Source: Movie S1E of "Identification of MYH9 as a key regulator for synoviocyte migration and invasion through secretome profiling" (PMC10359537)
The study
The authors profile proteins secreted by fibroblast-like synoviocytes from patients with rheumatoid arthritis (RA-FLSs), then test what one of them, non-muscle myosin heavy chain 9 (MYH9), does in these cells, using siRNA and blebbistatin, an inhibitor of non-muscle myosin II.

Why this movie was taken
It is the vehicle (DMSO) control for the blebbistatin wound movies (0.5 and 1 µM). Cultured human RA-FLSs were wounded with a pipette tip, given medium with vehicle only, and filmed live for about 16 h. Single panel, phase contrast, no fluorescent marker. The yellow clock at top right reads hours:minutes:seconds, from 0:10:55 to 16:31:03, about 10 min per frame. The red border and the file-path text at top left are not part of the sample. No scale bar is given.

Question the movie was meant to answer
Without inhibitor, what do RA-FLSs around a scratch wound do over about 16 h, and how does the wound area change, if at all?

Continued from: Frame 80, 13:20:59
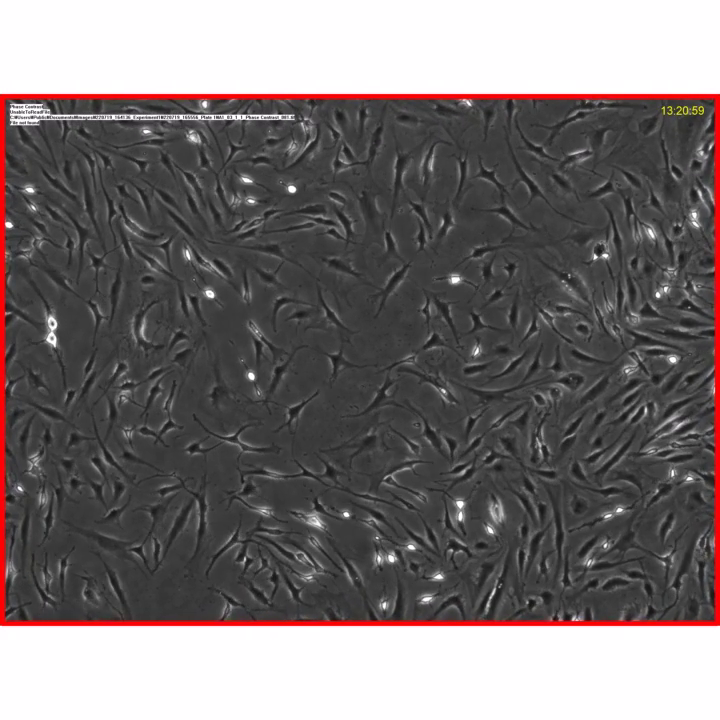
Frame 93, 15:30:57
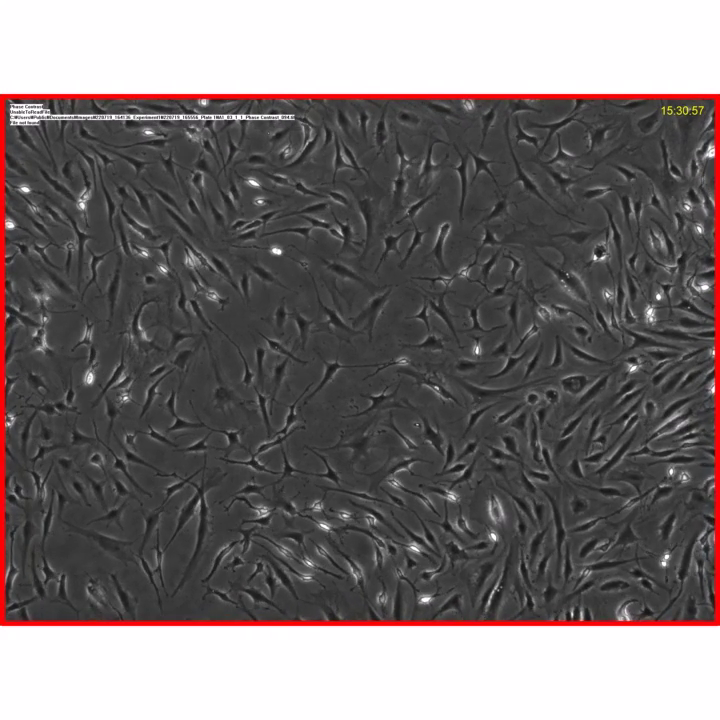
The fibroblasts are now bridging the narrower part of the wound, largely with long arms from cells that have spread within it. Daughters of a cell that rounded beside the gap finish separating and flatten within about 40 to 70 minutes, and spindles and branched cells then form a loose, end-to-end chain across the gap. One slender process now appears to reach the opposite margin, although phase contrast cannot show whether a junction has formed. Bare substrate remains between the arms, so the wound is bridged rather than filled.

Division continues on both sides at the lower pace, roughly six an hour: several cells round up, pair within about 20 to 30 minutes and spread again, while another bright body near the gap has newly rounded.

The pair from the large, flat cell is slower. Its daughters stay bright for more than an hour after 13:21, then flatten by about 15:00 while a bright bead persists between them, probably a late intercellular bridge. Delayed abscission is possible, so I would not yet call that division complete.

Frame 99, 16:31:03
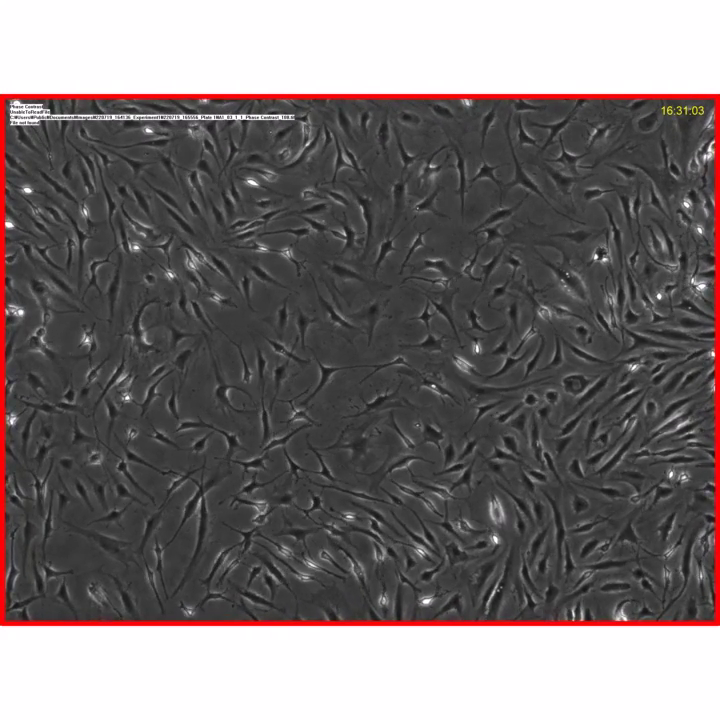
At the end of the recording, the fibroblasts have spun a loose network across the narrower part of the wound, but bare substrate still lies between their arms. The long arm across the gap persists for the full hour, though it bends, so it is probably anchored at both ends. Nearby, a dark, flat cell reshapes into a curved one with a thin, arched edge, likely by extending its lamella, without travelling far.

Division still adds cells. A round cell near the sparser margin becomes a pair within about 10 minutes, and its daughters separate and largely flatten by 50 minutes. Another deeper on that side does the same, while one cell there newly rounds and pairs. In the dense population, several bright bodies dim and lengthen, extending recovery.

Over 16 hours, these vehicle-treated cells have closed the wound as an open band, though not to the density behind it. Edge cells did most of the narrowing in the first six hours by advancing and extending, while the interior retracted and began to recover; division and spreading then filled in. Successful divisions fit active myosin II, but do not measure its level.

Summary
These RA synovial fibroblasts refill the wound as loosely linked individuals, by actin-driven protrusion, crawling and respreading, with division adding cells later. From about 0:51 many interior cells drew up into compact bodies on branched processes, peaking near 3:01, while edge cells entered the gap. From about 4:21 most cells gradually flattened again, so the retraction was largely reversible. The first divisions I can find come at about 3:51 and 4:01, inside the still drawn-up populations. Their pace rises to a maximum of roughly 17 an hour in this field between 8:41 and 11:41, then falls to about six an hour or fewer. Single rounding cells gave up ground briefly.

Closure and retraction overlap. The wound narrows fastest in the first three to four hours, while interior cells are still drawing up, and then more slowly. The roughly eleven divisions before 6:21 all lay behind the margins, so early closure reflects advance and extension of edge cells; division near and within the gap contributed afterwards. By 16:31 sparse, branched cells occupy most of the former wound, with bare substrate between them.

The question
Without inhibitor, the fibroblasts around the scratch advance singly or in loose groups, extend long arms, and later divide and spread within the gap. The wound area falls substantially. Its width is a little over half of the starting value at 3:10:58, about half at 4:21:05 and a third to a half at 6:21:02. Cells interrupt the band at 7:40:56, no continuous band remains at 11:41:03, and a sparse cell network fills it at 16:31:03, when cells and their processes cover about 60% of the former gap against about 74% outside it. The movie answers this clearly for the direction and time course in one field. Exact areas depend on how the edge of thin processes is drawn, and one field gives no spread between replicates. In the two movies that file order assigns to 0.5 and 1 µM blebbistatin, more open space remains by the same measure (about 8, 19 and 29% for vehicle, 0.5 and 1 µM), which fits slower closure under myosin II inhibition, but their gaps also start wider.

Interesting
First, the vehicle-treated interior cells retract with branched processes for hours, then recover. A retraction of similar timing occurs in both presumed blebbistatin movies, peaking at about three hours, so myosin II inhibition does not cause it and early comparisons share it. The control-siRNA movie with IL-1β, also wounded, shows no comparable wave, which points to something shared by this experiment, such as medium change, DMSO, temperature or illumination, though that culture differs in several ways. I am confident of the response but not its cause. Untreated, unwounded and pre-equilibrated wells, with phospho-myosin light chain staining, would test this.

Second, divisions begin during the retraction and peak after recovery. Delayed mitotic entry in some cells or a serum-driven cell-cycle response could explain the rise; I am fairly sure of the cluster, less sure of synchrony. Rounded cells also become separating pairs in both presumed blebbistatin movies, so completed cleavage says little about how active myosin II is at these doses. FUCCI reporters and EdU would test the timing, and mitomycin C would show how much closure depends on proliferation.

Third, a large, flat, granular cell resists the early retraction yet later divides slowly, its daughters possibly keeping a bridge. Such cells can look senescent, but this one cycled. It might be polyploid, which is only a guess. Live DNA imaging with tubulin and midbody markers would show ploidy and abscission.

